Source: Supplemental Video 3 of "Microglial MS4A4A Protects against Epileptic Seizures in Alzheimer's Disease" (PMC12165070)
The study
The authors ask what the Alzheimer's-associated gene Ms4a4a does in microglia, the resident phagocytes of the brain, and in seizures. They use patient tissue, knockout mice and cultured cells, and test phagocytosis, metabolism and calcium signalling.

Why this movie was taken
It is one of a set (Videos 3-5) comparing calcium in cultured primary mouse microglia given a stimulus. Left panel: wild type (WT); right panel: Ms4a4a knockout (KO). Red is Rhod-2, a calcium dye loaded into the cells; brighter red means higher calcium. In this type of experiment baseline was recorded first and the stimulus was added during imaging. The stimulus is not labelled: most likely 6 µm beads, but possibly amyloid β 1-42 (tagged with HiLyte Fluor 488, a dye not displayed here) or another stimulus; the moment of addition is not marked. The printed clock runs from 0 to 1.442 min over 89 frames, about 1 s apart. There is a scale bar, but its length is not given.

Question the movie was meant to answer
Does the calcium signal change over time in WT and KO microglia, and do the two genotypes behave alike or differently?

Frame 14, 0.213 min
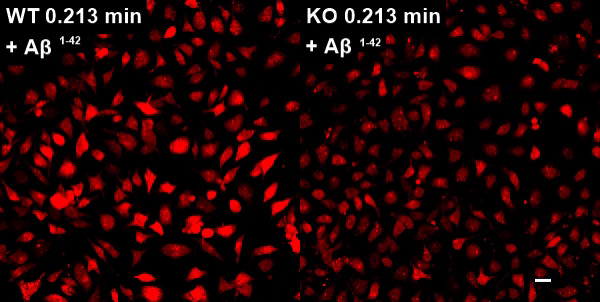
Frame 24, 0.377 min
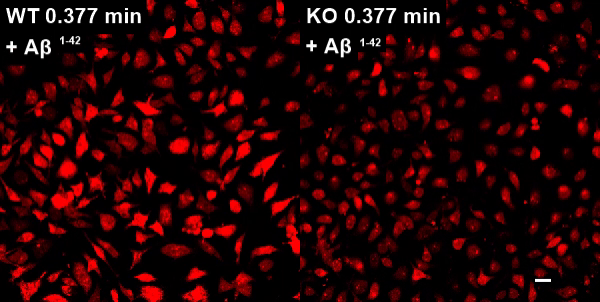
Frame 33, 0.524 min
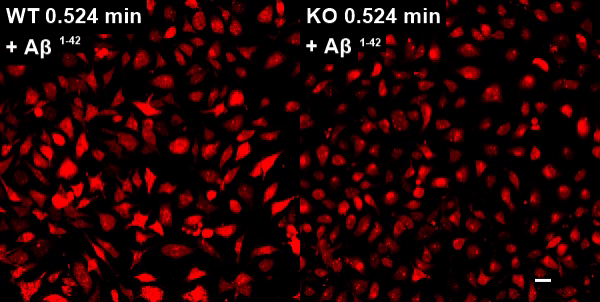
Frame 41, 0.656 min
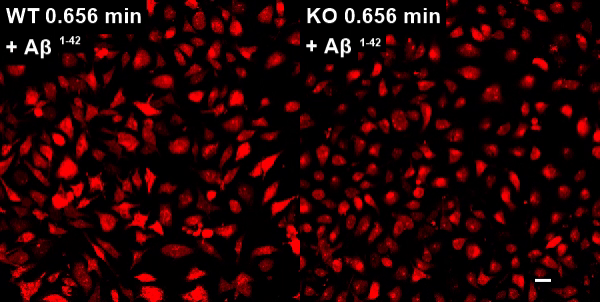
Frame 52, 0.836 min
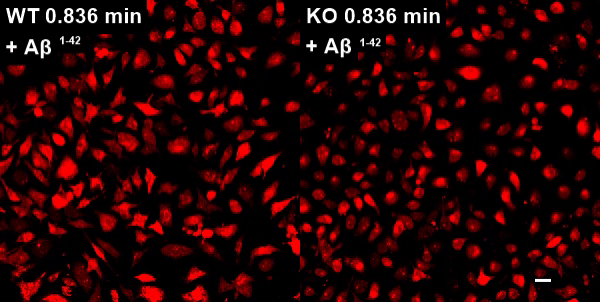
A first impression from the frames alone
Loss of Ms4a4a may desynchronise the calcium response rather than shrink it in each cell. Seen: WT cells jump together in one frame. KO cells take a small shared step, then brighten one at a time over roughly 35 s; more than half exceed twice their own baseline at some point, while others are already clearing. Averaging scattered transients lowers and broadens a population mean, so a field-average trace could look like a weak response even if single KO cells rise nearly as far as WT cells. Inference: Ms4a4a may set the probability or delay of triggering (receptor clustering, threshold) and the duration, rather than the capacity to raise calcium.

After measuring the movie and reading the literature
Knockout cells: weaker amyloid jump, not just scattered
In this one movie, brain immune cells lacking Ms4a4a do light up at scattered times after amyloid, but allowing for the timing does not restore their signal: single cells still peak at about half the normal height, the immediate jump is smaller, and a scattered late rise occurs in both cultures.

The deciding experiments cannot be run from these files: no replicate Aβ wells, dose series, calcium-free medium or maximum-calcium calibration. What follows describes one field per genotype.

When amyloid is added, wild-type cells brighten almost together; the field mean nearly doubles between frames 12 and 13. Knockout cells take a small step within two frames and then brighten one at a time. The first reader saw this correctly: 106 of 173 knockout cells exceed twice their baseline, against 121 of 159 wild-type cells, and knockout half-peak times spread over 2-27 frames in unsaturated responders.

The proposed meaning was that scatter, rather than weak single cells, lowers the knockout mean. Taking each cell's own peak, whenever it comes, tests this. Knockout reaches 0.47 of wild type by mean trace and 0.51 by single-cell peaks, although excluding saturated cells favours the knockout. Only 11 of 113 knockout cells reach the wild-type median peak. The reader's own refuting condition is met: single-cell signals are smaller, as the paper states. What survives is that timing is altered.

The main difference is the immediate step: above 1 dF/F0 in 40 of 68 wild-type but 7 of 113 knockout cells. The late scattered phase is in both, 34 of 68 and 89 of 113. It is commoner in the knockout and larger there in absolute grey levels, so it is not simply equal; wild-type cells that are already bright may have less room. Late onset times do not differ detectably in median or spread. Cells with steps below 1 peak alike in both panels.

One finding weakens any genetic conclusion. The wild-type step grows about sixfold from left to right across its own field, from 0.51 to 2.98, while knockout is flat near 0.45. The leftmost wild-type quarter resembles the knockout. Knockout is still lower within each half, but dose, delivery or local culture state can evidently change the step as much as the panel difference.

Stage shift, gain change and dye bleed-through do not explain the step, and PBS gives none. A pause or refocus at addition is not excluded. With beads, 9 of 18 knockout cells respond, together and weakly, so scatter does not repeat there.

Figure 5D already plots the small step and late hump of the knockout mean, undiscussed. Longer delay with a weaker agonist is known in HEK cells (PMC11011116). The finding is thus a per-cell refinement of a published amplitude difference, with cause untested.

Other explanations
1. First reader's meaning: desynchronised rather than smaller in each cell (about 5%). For: KO half-peak timing is scattered. Against: KO/WT 0.47 to 0.51 once timing is removed; 11/113 KO cells reach the WT median peak; excluding saturated cells favours KO. Late onset spread does not differ between panels (Levene p=0.34).
2. Weaker effective stimulus, same pathway (about 50%; compatible with the description above). For: WT cells with KO-sized steps behave like KO; in HEK cells a near-threshold dose delays the response to 52 s versus 14 s (PMC11011116). Source could be reduced Aβ sensing in KO or unequal Aβ delivery. The WT gradient across x makes unequal delivery, or local culture state, a serious possibility. Not separable with one field each.
3. Slow mixing across the field causes the late KO scatter (about 7%). Against: KO step covers the field within two frames (y-gradient rho 0.62 between frames 13 and 15); late onset unrelated to x (p=0.33) or y (p=0.27). For: weak neighbour clustering, 12.9 vs 14.1 frames, p=0.03.
4. Focus, haze or a recording gap makes part of the WT step (about 10%). For: it completes in one frame, out-of-focus objects vanish, image correlation drops. Against: no lateral shift, unchanged cells, later decay, simultaneous KO step, no step with PBS. An unmarked pause cannot be excluded.
5. HiLyte 488 bleed-through (under 3%): background does not rise.

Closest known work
Nearest: PMC11011116 (opened): HEK cells respond all-or-nothing and with longer lag to weaker agonist. Same: weak drive goes with late calcium rises. Different: cell, agonist, receptor isoform lines. Left as new: only a per-cell description of the Ms4a4a/Aβ case, in one field per genotype.
PMC12165070 (opened, source): mean traces only, read as amplitude.
PMC4387530 (opened): urothelial cells under one agonist split into rapid, spiking and slow/absent classes; warns about mean-field traces; no knockout.
PMC11663944 (opened, review): cites MS4A4A silencing reducing mast-cell calcium influx, and MS4A4A with Dectin-1/SYK; same direction, no timing.
PMC5331284 (opened): STIM1-/- microglia keep the transient UDP rise and lose sustained influx; a different component.
PMC8906810 (opened): TREM2 KO microglia, larger ADP signals; per-cell release versus entry.
PMC1097754 (abstract only): biphasic PAF response in human microglia.
PMC4436782: tried, not available.

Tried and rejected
Removing timing to rescue KO amplitude: no rescue, nor in the left half alone.
Eroded cell cores: same result.
Late scatter as a KO-only feature: rejected, 34/68 WT cells show it.
'Late phase equal in both', my first wording: withdrawn; it is commoner and in absolute terms larger in KO.
Uniform WT response: rejected; strong left-right gradient.
Pairwise correlation as synchrony: KO 0.46, WT 0.32, opposite to desynchronisation, but dominated by slow decay.
Stage shift, gain change, bleed-through: not supported.
Limits: compressed 8-bit display movie with clipped black and white; one field per genotype; cells are not independent replicates, so p values describe these fields only. Saturation filtering drops more WT than KO cells; with all cells, KO/WT mean-of-peaks is 1.23/2.55.

